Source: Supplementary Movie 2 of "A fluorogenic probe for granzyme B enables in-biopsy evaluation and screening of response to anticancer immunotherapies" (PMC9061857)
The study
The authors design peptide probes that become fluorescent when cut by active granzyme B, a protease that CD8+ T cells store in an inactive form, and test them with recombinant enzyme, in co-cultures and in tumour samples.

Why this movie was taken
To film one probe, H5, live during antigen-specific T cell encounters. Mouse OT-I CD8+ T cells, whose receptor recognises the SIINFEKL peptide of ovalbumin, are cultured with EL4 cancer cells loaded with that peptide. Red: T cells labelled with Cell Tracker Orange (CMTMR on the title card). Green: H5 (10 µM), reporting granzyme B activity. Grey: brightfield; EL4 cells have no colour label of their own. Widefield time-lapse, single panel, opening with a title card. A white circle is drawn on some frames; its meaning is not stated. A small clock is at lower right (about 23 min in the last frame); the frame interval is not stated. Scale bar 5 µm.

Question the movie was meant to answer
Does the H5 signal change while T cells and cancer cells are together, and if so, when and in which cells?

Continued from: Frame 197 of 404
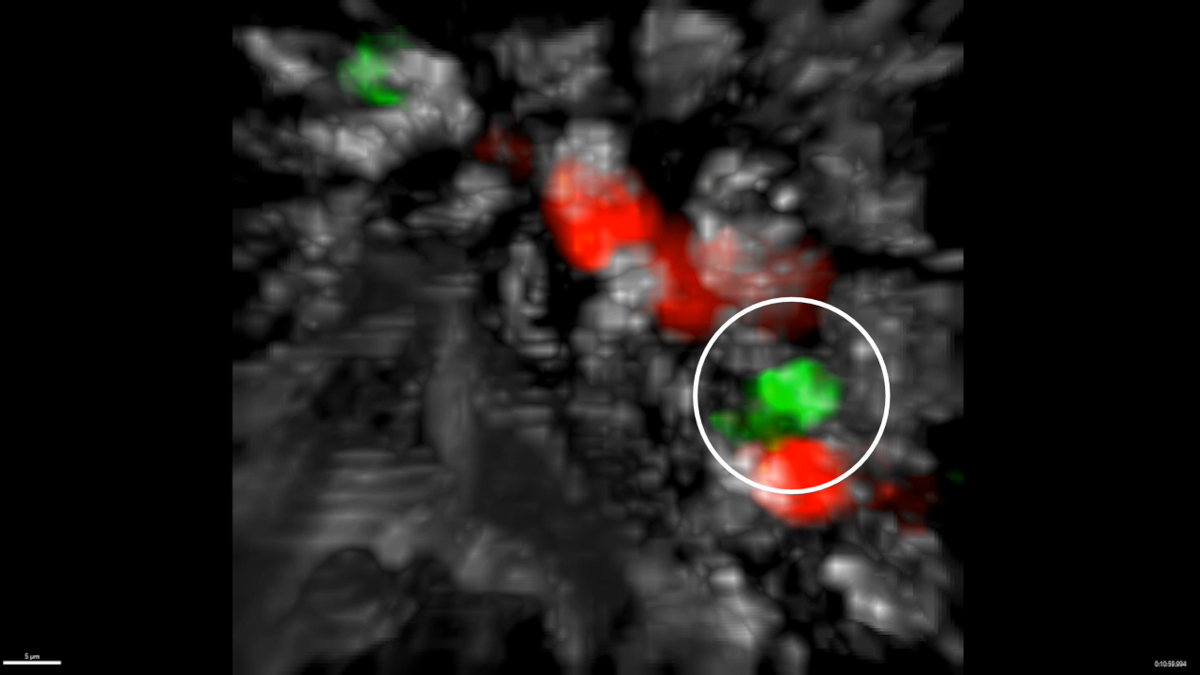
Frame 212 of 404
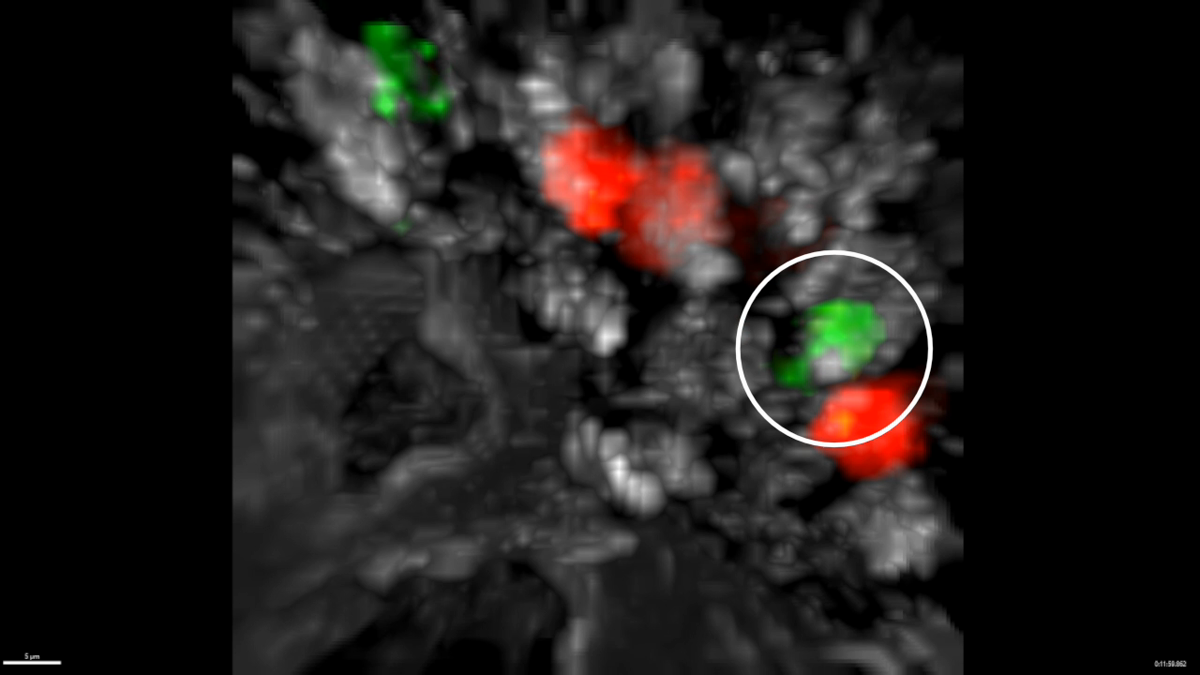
The circled target still retains cleaved H5 and stays paired with the lower OT-I cell, their centres about 8 µm apart at 12 min, so granzyme B has not yet led to wholesale probe loss. The grainy shelf of H5 is now a compact, dim lobe of about 3 µm, with an H5-poor patch beside it. A retracting or re-forming bleb could do this, with the patch perhaps an organelle-rich region or an overlying neighbour, though the view has turned again.

A small mixed-signal spot now lies inside the lower T cell's outline, some 3–4 µm from the target's H5 edge. I was too quick to dismiss mixed signal in this cell as border overlap: a little granule-associated protease activity or engulfed probe is possible, as is target material above or below.

The middle T cell's main body now lies against the upper one, farther from the target, leaving only a dim remnant nearby. That favours the lower cell as attacker, without showing who delivered granzyme B earlier.

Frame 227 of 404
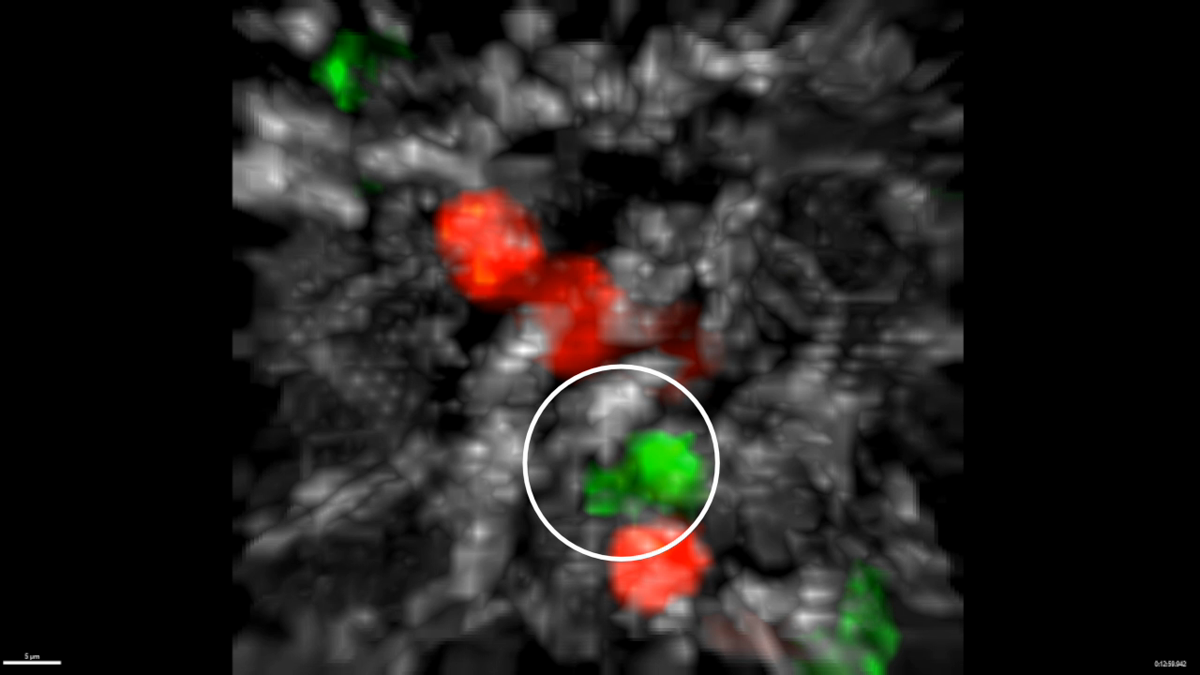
The circled target still holds its cleaved H5 at about 13 min, with its main body roughly 6 µm across and a dimmer lobe of about 4 µm still attached, so its membrane has not yet let the probe escape wholesale. H5 looks brighter and more even now that the signal-poor patch is gone. That patch was therefore probably an overlying neighbour rather than organelles, and the gain need not mean fresh granzyme B delivery. A small new H5 point on the far side of the body could be another protrusion, but one view cannot establish it.

The lower OT-I cell remains beside the target, their centres still nearly 9 µm apart. Its mixed-signal spot has disappeared, which weakens the case for lasting protease activity or engulfed probe inside it.

The dim CMTMR-labelled body near the middle T cell is clearer and lies about 3–4 µm from the target. I leaned too heavily on the middle cell's apparent withdrawal to favour the lower attacker. The H5-positive cell now at the periphery came in as the view shifted, so it is not evidence of a new kill.

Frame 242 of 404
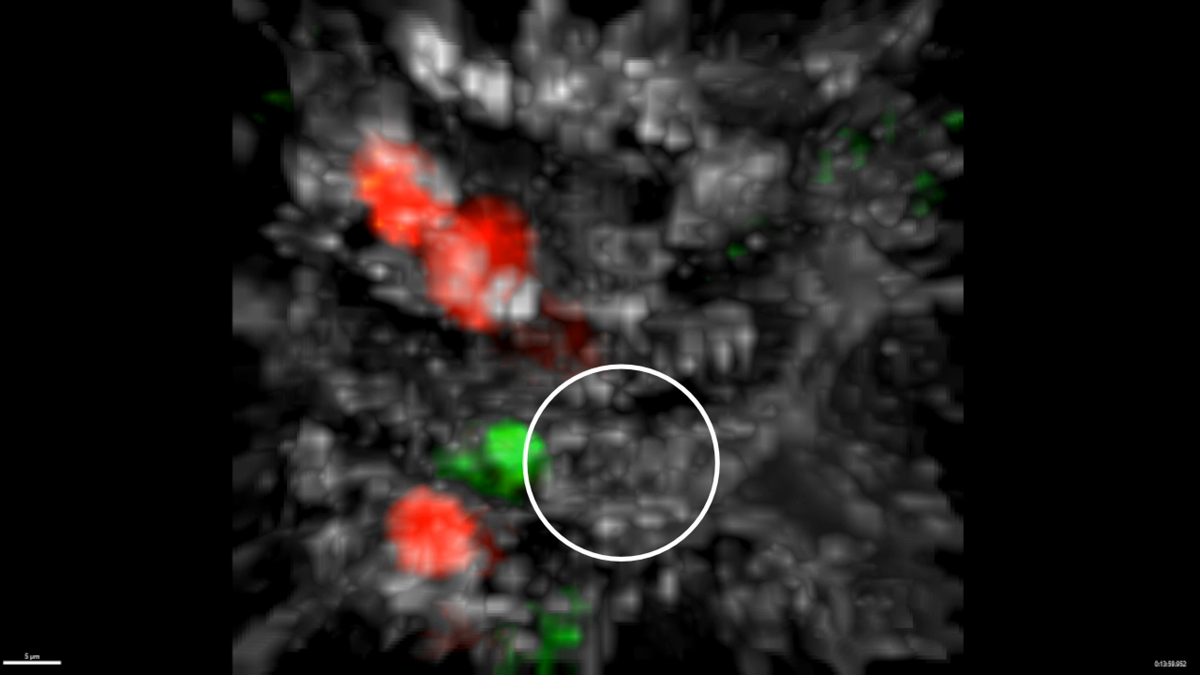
The target keeps its cleaved H5 at about 14 min, so there is still no wholesale loss of probe more than eight minutes after granzyme B activity rose. The bright body, about 5–6 µm across, stays joined to a tapering lobe through a dim band of H5. A side lobe has been visible at most time points since 9 min, but apoptotic blebs elsewhere usually come and go within a minute or two, and these cells are sampled only once a minute. Successive short-lived blebs and one lasting deformation would therefore look alike here.

The target and all the labelled T cells have shifted together, carrying the target out of the circle; this is drift or a turned view, not migration. The lower OT-I cell remains nearby, centres nearly 10 µm apart with a narrow gap, too small a change to call detachment. A dim CMTMR process, probably a uropod, lies on its flank. No T cell clearly gains H5, and the weak peripheral specks probably came into view with the shift.

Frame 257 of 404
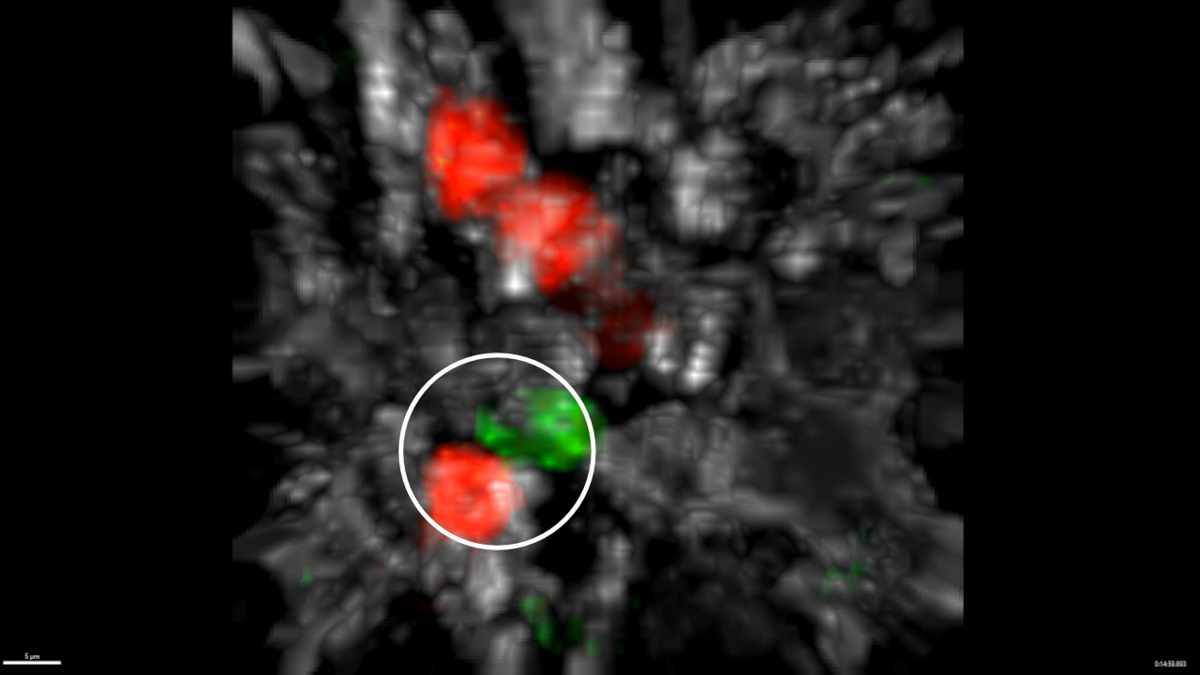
The target's cleaved H5 is now spread more evenly across the cell, with a lower peak brightness than a minute ago. By about 15 min the bright body and dim side lobe have merged into one mottled mass about 11 by 7 µm. The total H5 visible in it has not fallen; it is somewhat higher than at 14 min, so this is redistribution or a changed view rather than probe loss. A softening cell spreading as granzyme B-activated caspases act on its cortex could look like this. However, the view has turned again and an unlabelled neighbour seems to cover the H5-poor patch, so spreading is not established.

The lobe may have been one side of a single, partly covered cell rather than a bleb.

The lower OT-I cell meets the target's edge again, their centres about 8–9 µm apart, so the pair has not separated. The dim T cell is clearer and rounder, still about 3 µm from the target, and no T cell clearly gains H5. The circle was moved onto the pair while the cells stayed still, suggesting it marks this encounter.

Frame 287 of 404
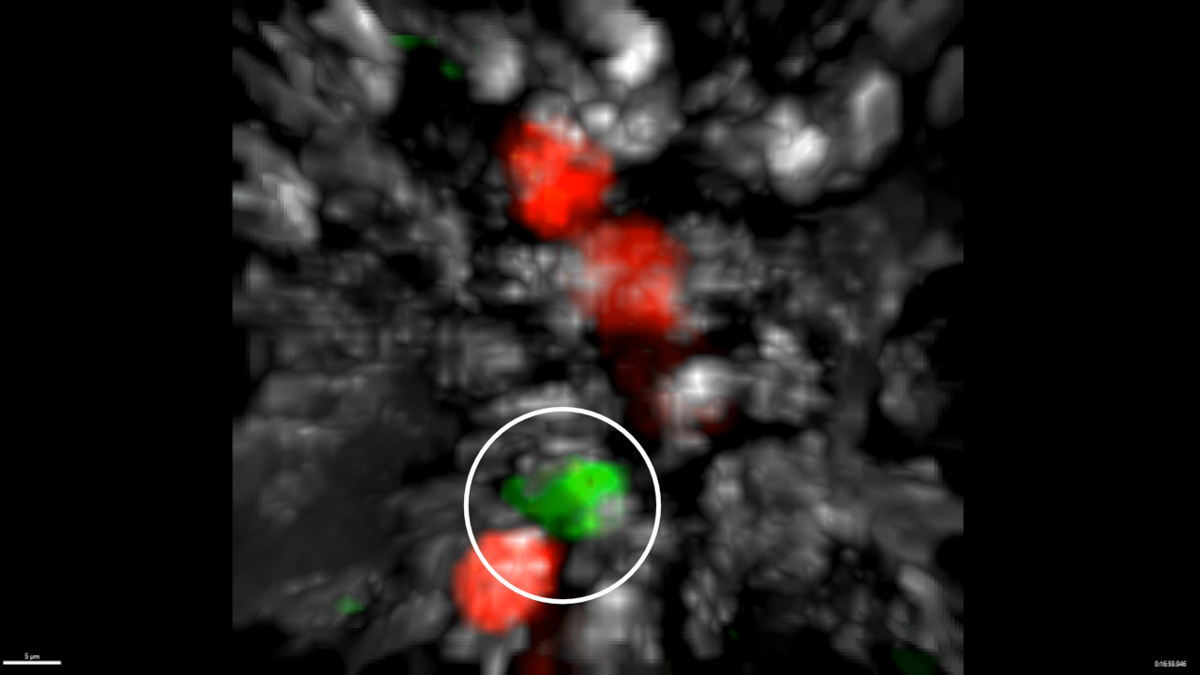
The target still retains its cleaved H5 at about 17 min, some 11–12 min after granzyme B activity became strong. Peak H5 brightness recovered at 16 min and stays high, so the dimmer, even signal at 15 min was more likely a partly covered view than cell spreading. The target looks like a 6–7 µm body beside a separate-looking lobe at 16 min, then again like one mass about 11 by 7 µm. Granzyme B-activated caspases could be deforming it, but overlying cells and the turning view can also make this split come and go.

The lower OT-I cell remains against the target, centres about 9 µm apart, with no clear H5 gain. The large upper T cell, which is not touching the target, shows two small mixed-signal spots at 16 min that fade by 17 min; granule-associated activity, engulfed probe or overlap could each give these. The dim CMTMR structure near the lower cell shifts from one flank toward the other, so it may be a deeper T cell rather than a uropod. The dim T cell near the middle one now shows on both sides of an unlabelled neighbour, which may be a contact or mere overlap; that neighbour has no H5.

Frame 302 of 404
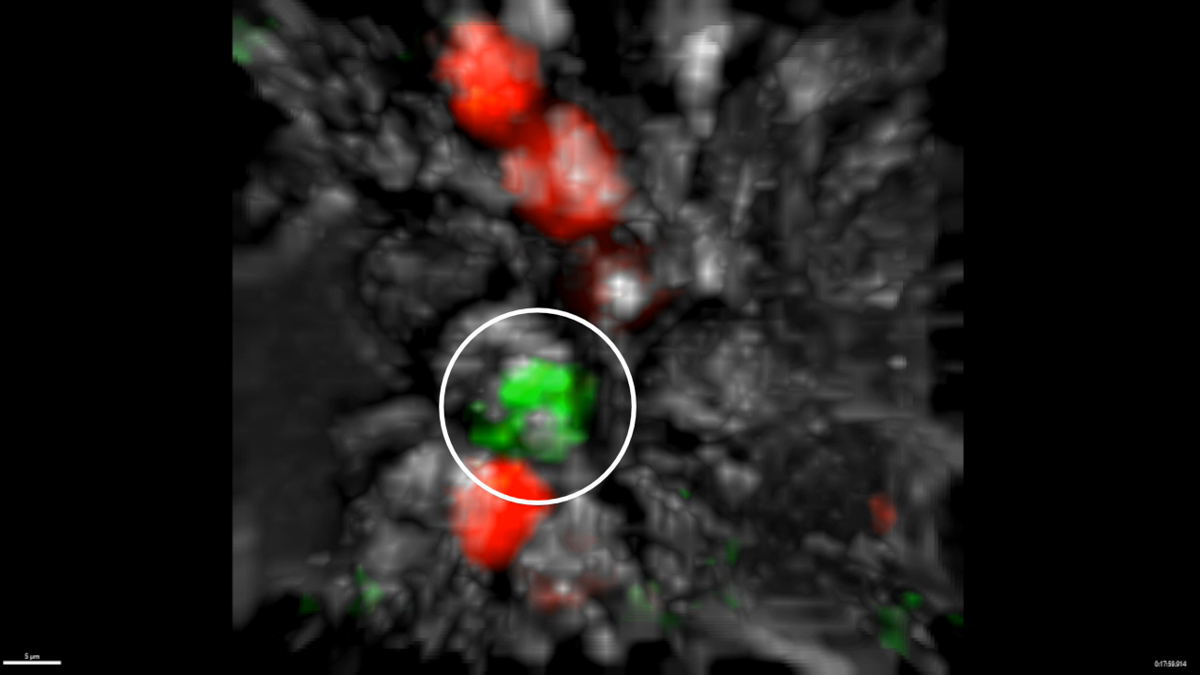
The target still retains its cleaved H5 at about 18 min, with bright signal and no sudden loss; retained probe alone does not tell whether its membrane is intact. H5 now spans about 11 by 9 µm, with an H5-poor patch about 3–4 µm across largely enclosed by signal and a dim lobe toward the lower OT-I cell. Caspase-driven deformation or an organelle that excludes probe could produce this, but a similar patch lay at the target's flank a minute ago, so an overlying neighbour seen from a turned view is likelier.

The lower T cell remains against the target, centres 9–10 µm apart, and tapers away from it, perhaps still polarised toward the contact. The dim CMTMR patches beyond it now lie apart from its body, strengthening the deeper T cell reading over a uropod. The dim T cell near the middle one still borders its unlabelled neighbour on both sides, yet that neighbour gains no H5. Peripheral H5 specks came in as the field shifted and do not show new killing.

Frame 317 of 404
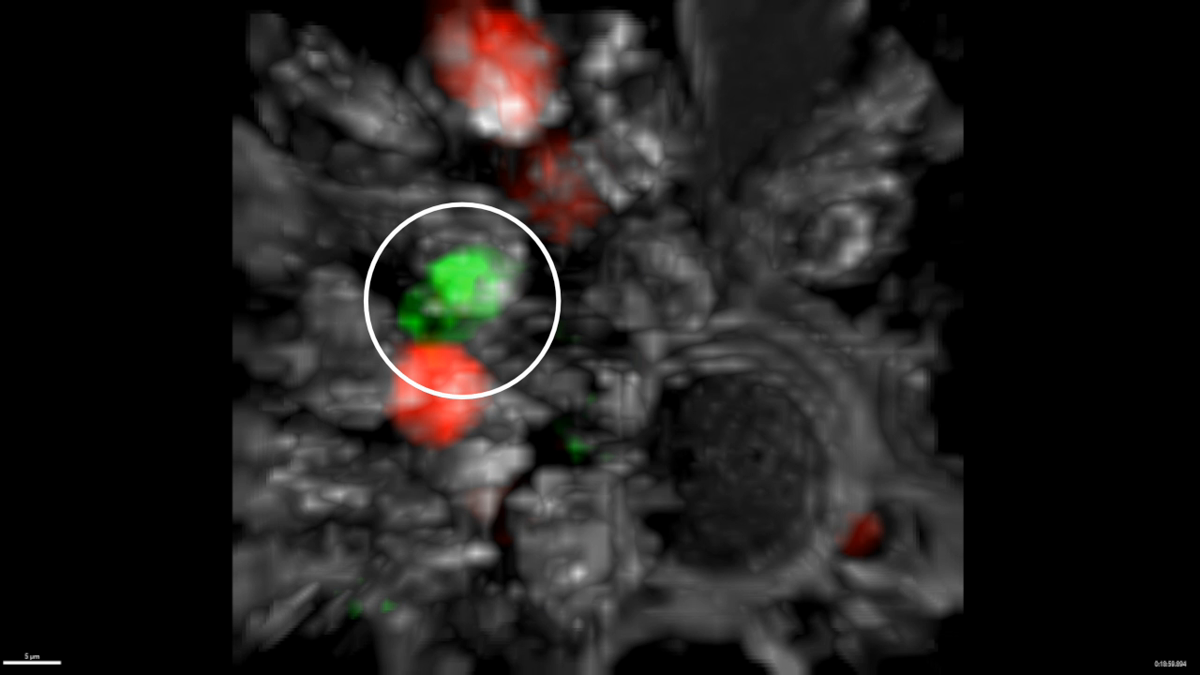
The target still holds its cleaved H5 at about 19 min, roughly 14 min after granzyme B activity became strong. The H5-poor patch is no longer enclosed, and pale unlabelled material now lies over the bright body's far flank. This supports an overlying neighbour over an organelle or caspase-driven deformation. H5 again forms a 6–7 µm bright body with a dim lobe toward the lower OT-I cell, with no further rise; the fall in visible H5, about a fifth, probably reflects the covered flank.

That T cell remains against the lobe, centres about 9 µm apart. It now looks rounder, which weakens my reading of its taper as lasting polarity, since the view has turned again. The mixed tint at the border is probably overlap, not granzyme B activity in the T cell.

The dim T cell now appears as one mottled body about 3–4 µm from the target, with no neighbour splitting it. The contact I considered there was therefore probably overlap. The uppermost T cell appears to have shifted out of view rather than crawled away.

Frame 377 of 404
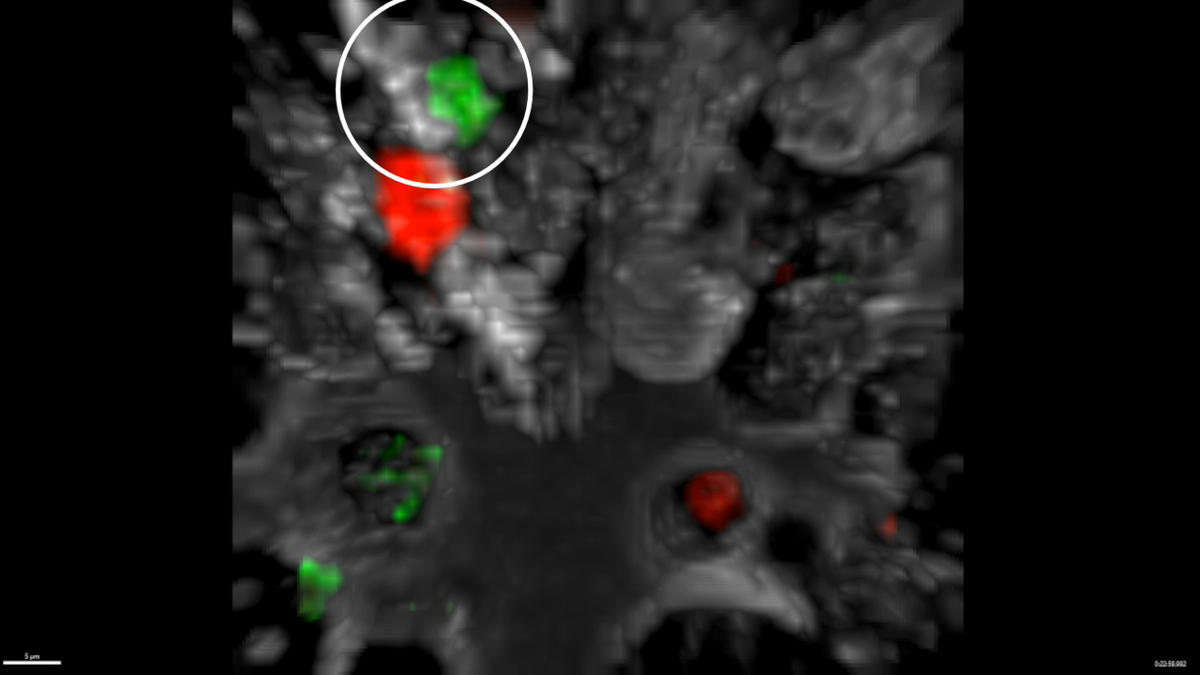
The target carries strong cleaved H5 through about 22 min, then shows less of it at 23 min, roughly 18 min after granzyme B activity became strong. In that last minute its brightest part dims by about a fifth and the visible H5 area shrinks by about a third, to roughly 8 by 6 µm. Pale unlabelled material beside it probably hides part of the target, so slow loss is not established. No lasting bleb or collapse is clear.

The lower OT-I cell stays paired with it, centres about 8–10 µm apart. It broadens along the target at 21 min, rounds up by 22 min, then tapers away with a narrow gap at 23 min. Contact remodelling could do this, but so could the turning view. A mixed-signal spot at its edge at 21 min fades, suggesting overlap rather than sustained activity in the T cell.

The other candidate attackers have almost left view with the drift. A distant cell with stranded, patchy H5 came in already positive, with no labelled T cell touching it; it may be an older hit or a dying cell retaining probe.

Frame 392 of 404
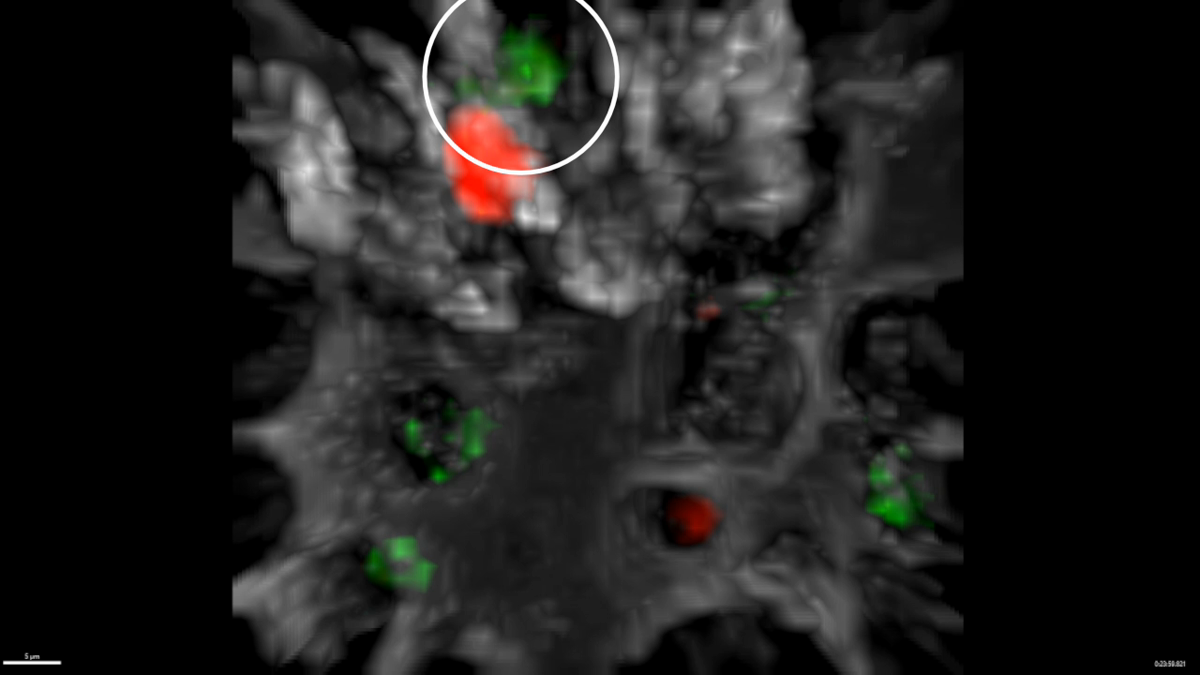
The target's H5 signal is dimmer at about 24 min than a minute ago, by roughly a third, and grainier, over a body about 6–7 µm across with a faint lobe toward the lower OT-I cell. Cleaved probe may be starting to seep out, and this is the second successive dimming. Neither the T cell nor the stranded H5-positive cell fades much, which argues against a general loss of light. However, other H5-positive cells changed by as much or more within single minutes earlier as the view turned, so a covered or deeper target could explain the drop and leakage is not established. A falling signal need not mean granzyme B has stopped working.

The T cell remains paired with the target, centres about 9–10 µm apart; its upper end now nearly meets the dim lobe, so last minute's gap was not detachment. It shows no clear H5 gain.

The distant stranded cell keeps patchy H5 around a dark interior, probably probe held in remnants or compartments. Another H5-positive cell came into view already positive, so it does not show a new kill.

